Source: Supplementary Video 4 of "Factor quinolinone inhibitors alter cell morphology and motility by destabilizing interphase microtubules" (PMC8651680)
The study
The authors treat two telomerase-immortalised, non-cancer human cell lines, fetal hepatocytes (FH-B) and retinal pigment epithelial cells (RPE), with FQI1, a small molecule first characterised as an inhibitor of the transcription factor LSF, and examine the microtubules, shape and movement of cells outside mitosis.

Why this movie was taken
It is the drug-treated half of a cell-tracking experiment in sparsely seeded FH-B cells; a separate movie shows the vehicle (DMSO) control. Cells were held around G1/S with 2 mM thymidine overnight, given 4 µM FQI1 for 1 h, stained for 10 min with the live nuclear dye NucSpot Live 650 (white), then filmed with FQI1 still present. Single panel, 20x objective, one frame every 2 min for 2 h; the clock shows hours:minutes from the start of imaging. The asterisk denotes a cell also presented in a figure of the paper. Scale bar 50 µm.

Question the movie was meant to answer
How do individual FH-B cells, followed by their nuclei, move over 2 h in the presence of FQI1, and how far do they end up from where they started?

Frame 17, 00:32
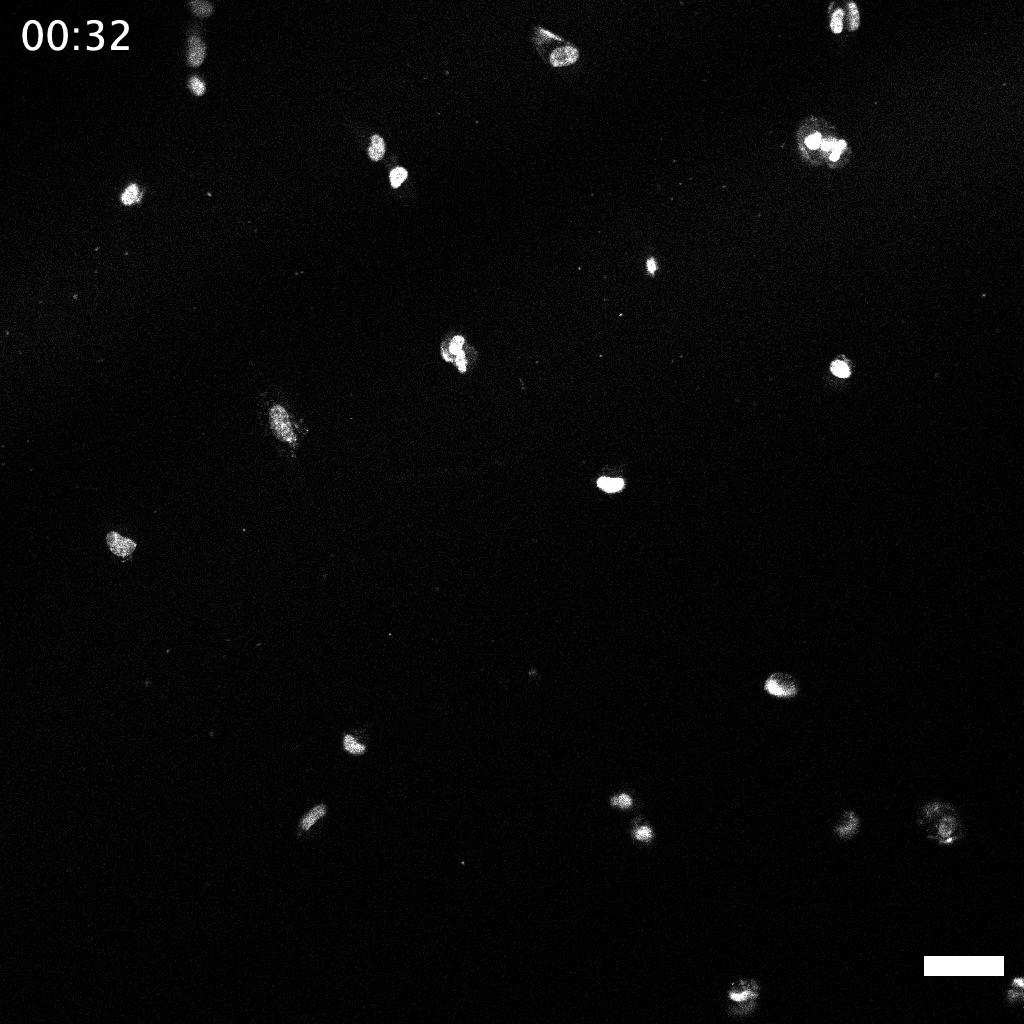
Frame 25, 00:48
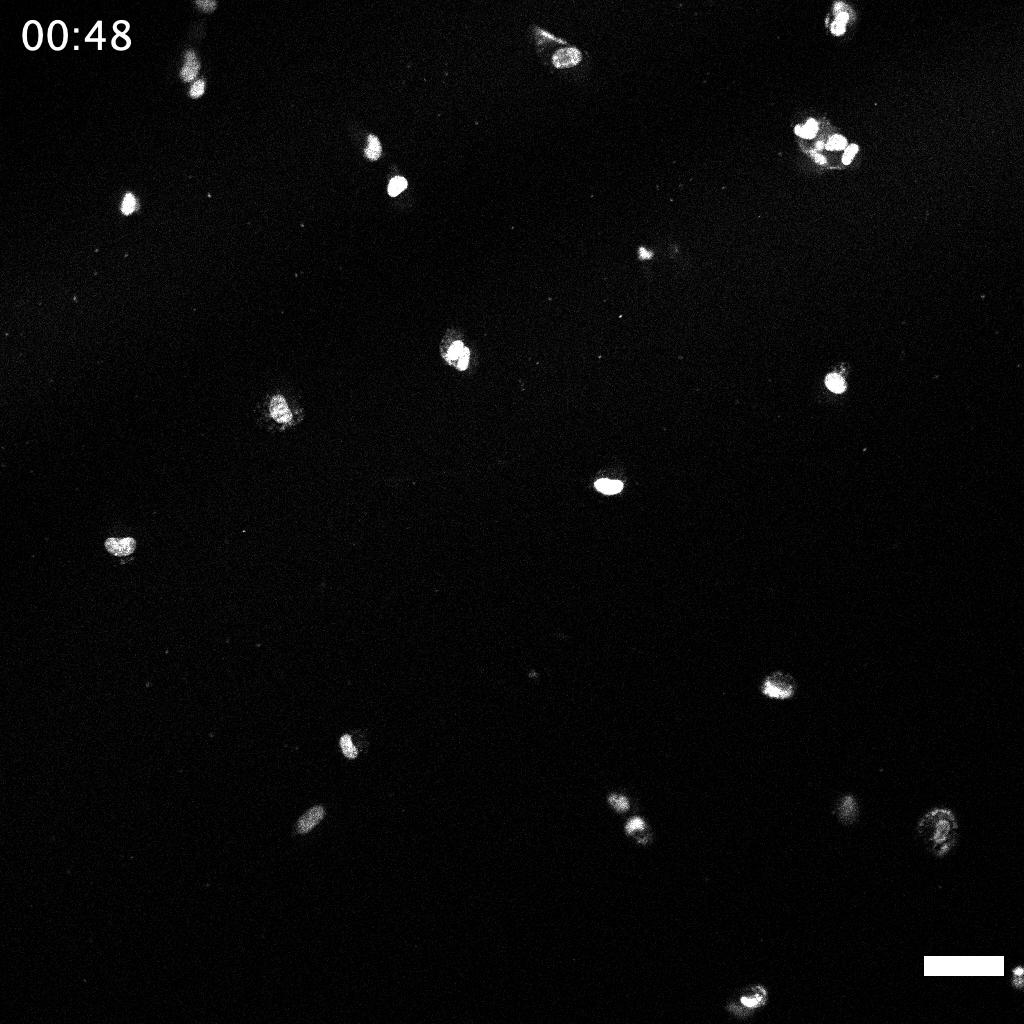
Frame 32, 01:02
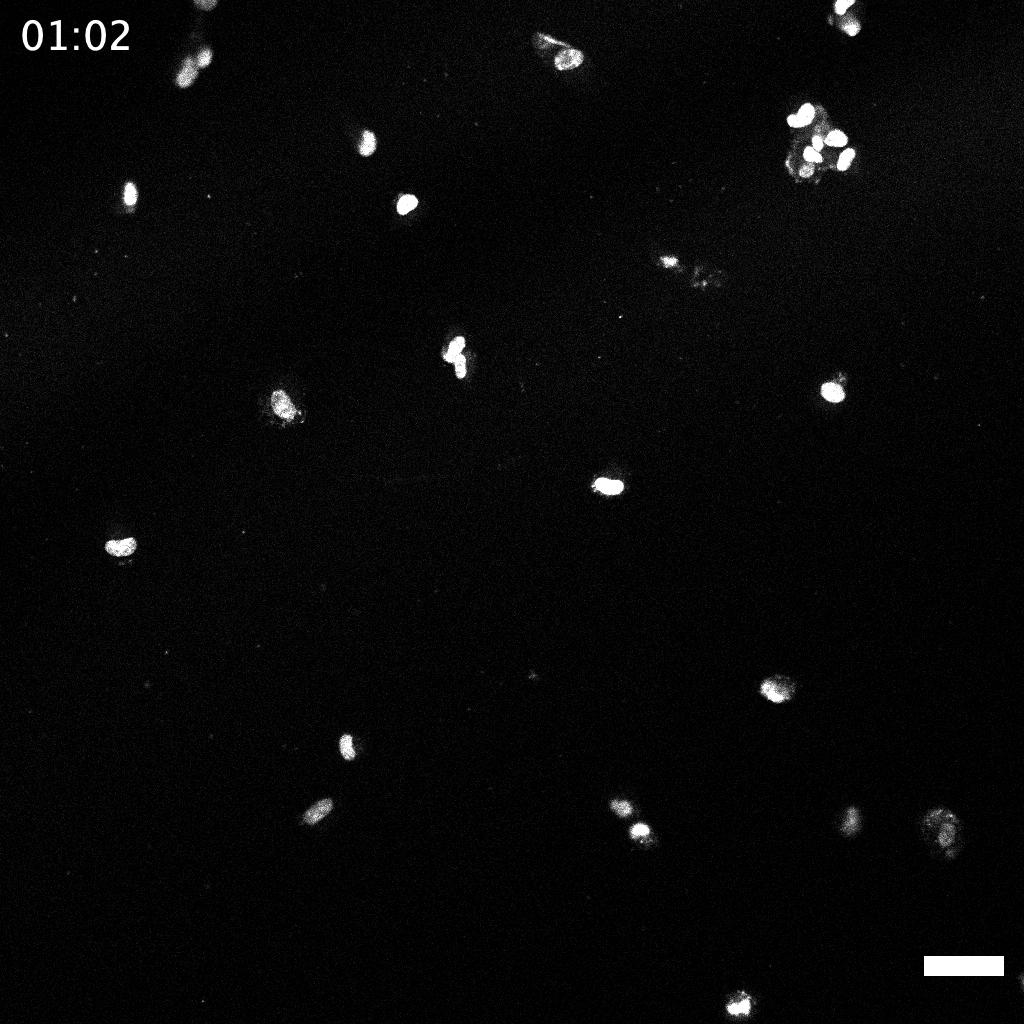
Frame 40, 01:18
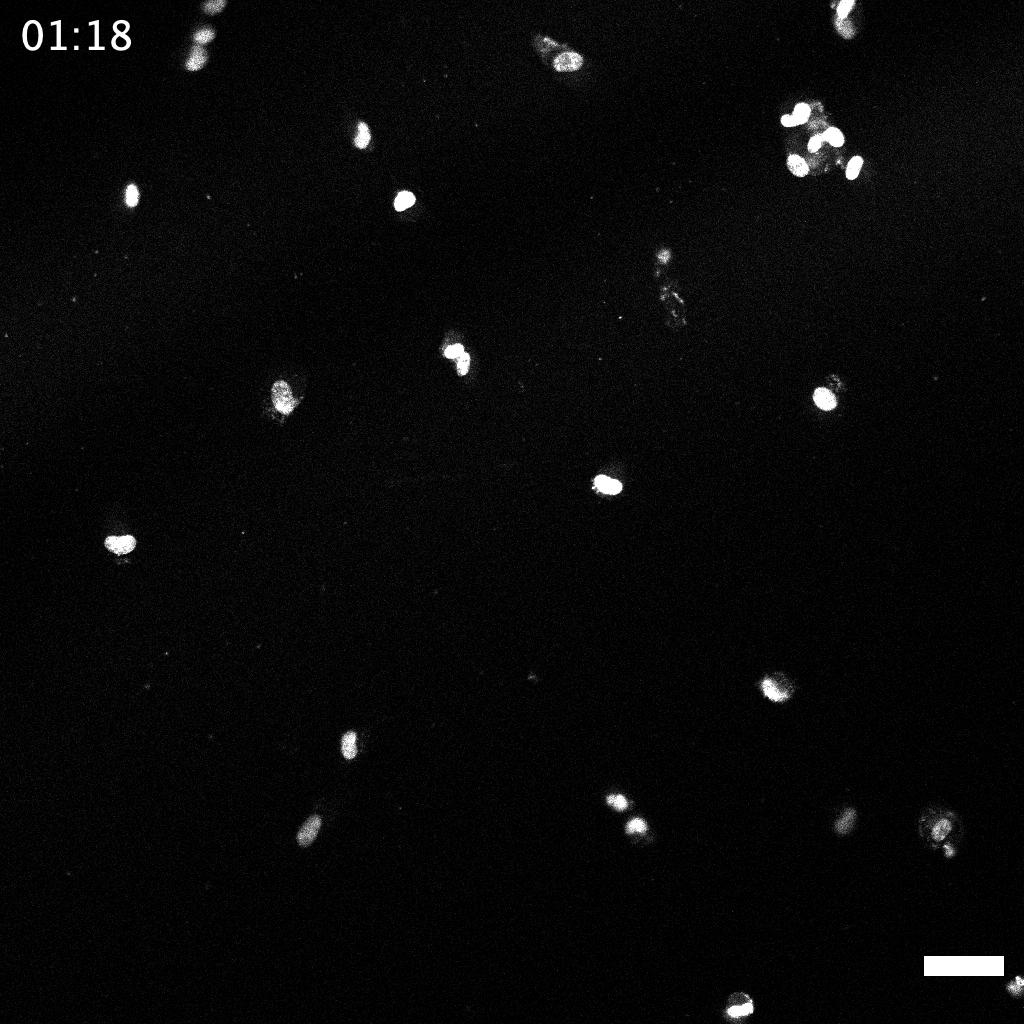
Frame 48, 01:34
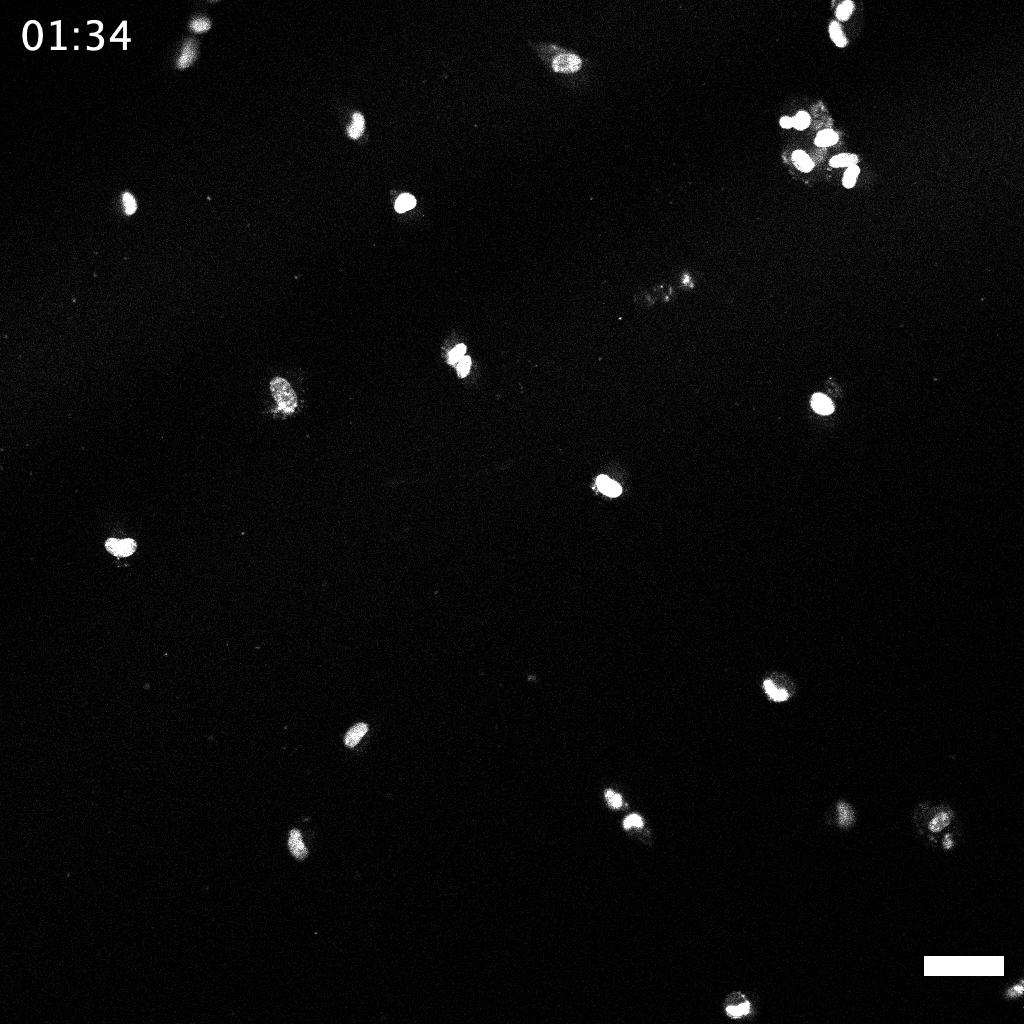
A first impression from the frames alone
A nucleus swings back and forth about 20 µm with a period near 25 min, then damps. The notes measured repeated out-and-back excursions along one line from about 00:20, turning every 24-26 min and fading after 01:40, so net displacement is only about 5 µm. Damping and a fixed axis suggest an oscillator, not a random walk. In other work, microtubule loss raises RhoA-driven contractility and can produce cortical oscillations, usually faster than this. Inference: two ends of one cell may contract alternately. Another possibility is that 2-min sampling aliases a much faster oscillation into a slow one.

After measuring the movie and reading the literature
One drugged cell's nucleus swings back and forth
In a film of human liver-derived cells given a drug that breaks down microtubules, 1 of 20 tracked nuclei swings up and down by 12 to 22 µm roughly every 25 minutes and then stops; none of the 113 nuclei tracked in the three companion films does so, but one cell cannot show whether the drug is the cause.

What is untested comes first. Only DNA is labelled, one frame every 2 min, with no washout or contractility inhibitor, so neither the cause nor the mechanism can be tested. What follows concerns 1 of 20 nuclei in one movie.

That nucleus does swing. At the lower right of the FQI1-treated FH-B movie, a dim kidney-shaped nucleus travels up and down along one line while its neighbours move independently. Between 00:20 and 01:38 it makes seven consecutive half-swings of 12 to 22 µm. Turns on the same side come 22 to 26 min apart, the last only 16 min. It travels about 162 µm and ends 9.5 µm from its start, not 5. 'Damped' is only partly right: swings shorten and quicken, then stop at 01:42.

Ordinary artefacts do not explain it. Different ways of locating the nucleus agree, no frames are duplicated, and no other nucleus shares its steps. It brightens at the lower turn, so depth or compactness also changes, but the whole outline shifts. When every simulated random walk is allowed its best window, at most 0.33% look this regular; corrected for picking one of 20 nuclei, up to 6.5%, and for all 133 tracks, up to about 36%. Aliasing of an oscillation near 2 min needs an unlikely period but cannot be excluded.

It does not repeat. The same test passes 0 of 15 DMSO FH-B, 0 of 59 DMSO RPE and 0 of 39 FQI1 RPE nuclei. One in 20 against none in 15 is no evidence that the drug is responsible. Smaller wobbles of 2 to 4 µm can look regular too, including in a DMSO cell.

The contractile reading is inference. FQI1 depletes microtubules, raises myosin light-chain phosphorylation and compacts FH-B cells, but blocking ROCK or myosin only slightly reduced that compaction. Compacted cells remain on thin fibres, so alternate pulling at two ends is plausible, and a nucleus moving in a still cell is equally possible.

The authors already write that FH-B movement was 'more oscillatory and stochastic' under FQI1. Fig. 5 and Supplementary Fig. S5 plot only start-to-end distance, which conceals such motion. The nearest study I opened, in bipolar glioma cells, shows oscillating nuclei and cells, with nocodazole making them rarer, which goes against a simple 'microtubule loss causes it' account. What remains new is one measured rhythm. Filming many cells every 10-20 s with membrane and myosin markers, with DMSO and washout, would decide.

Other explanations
1) Persistent confined random motion that happens to look periodic, about 15%. For: picked from 20 (corrected chance 0 to 6.5%) or from all 133 tracks (up to about 36%); a second nucleus (302,824) in the same movie makes one irregular 27 µm back-and-forth, R2 0.64 at 35 min. Against: +0.67 autocorrelation at 24 min and no other track passing. 2) Aliasing of an oscillation with period near 1.85 or 2.18 min, about 5%. For: 2-min sampling cannot exclude it; with cycle jitter of 2% or less an alias looks this regular almost always, and at 5% about half the time. Against: only about 5% of periods between 0.5 and 4 min alias to 20-30 min; at 10% jitter 2% look so regular; cells filmed every 30 s show no repeated 20 µm swings, but in the first 30 min of drug only, not at 1-3 h. 3) Passive swinging of a loosely attached or dying cell, about 10%. For: dim, blurred, brightness varies with position. Against: regular, slow, one-axis and nucleus intact for 2 h. 4) Drift, splicing or segmentation, under 2%.

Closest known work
Nearest opened: PMC3972233 (opened by passages), C6 and U87 glioma cells on bipolar micropatterns, oscillating nuclei or whole cells. Same: repeated back-and-forth along one axis. Differs: imposed lines, 14 h films, peaks of at least 25 µm required; 10 nM nocodazole cut the oscillating fraction (C6 51 to 26%, U87 49 to 15%), and raised period and amplitude in the C6 cells still oscillating; its periods are in Table S1, which I could not read. PMC8651680 (source, opened by passages): same movie, calls FH-B movement 'more oscillatory' under FQI1 without measuring it. PMC2705188 (opened by passages): microtubules restrain contractility; cites Pletjushkina 2001 (cortical oscillations on microtubule depolymerisation) and Paluch 2005 (shape oscillations), neither opened; that these are faster than 25 min is from memory. PMC7380942 (abstract only): Rho/Rac oscillations at cell edges. What is left as new: only the measured rhythm (about 25 min, 12-22 µm, abrupt stop) of one unpatterned FQI1-treated FH-B nucleus.

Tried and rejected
First tracking window cut off the nucleus and gave false gaps; repeated correctly. The first comparison used whole-movie fits for other nuclei but a chosen window for this one; repeated with every track given its own best window. Near misses in that test: (302,824) R2 0.64 at 35 min, 9.6 µm; (642,822) R2 0.74 at 22.5 min but only 4.1 µm, lower member of a close pair of nuclei; one DMSO RPE nucleus (517,281) R2 0.82 at 38 min but 2.1 µm. So small regular-looking wobble also occurs without drug, and the 8 µm size cut matters. Tracks with several large reversals at (211,10), DMSO FH-B (891,549) and DMSO RPE (880,783) fit no steady period (R2 at most 0.46), and area changes of 28-42% suggest merging of neighbours. Contrast stretching gave only a faint patch beside the nucleus, not a cell outline. Literature searches gave nothing nearer than PMC3972233.

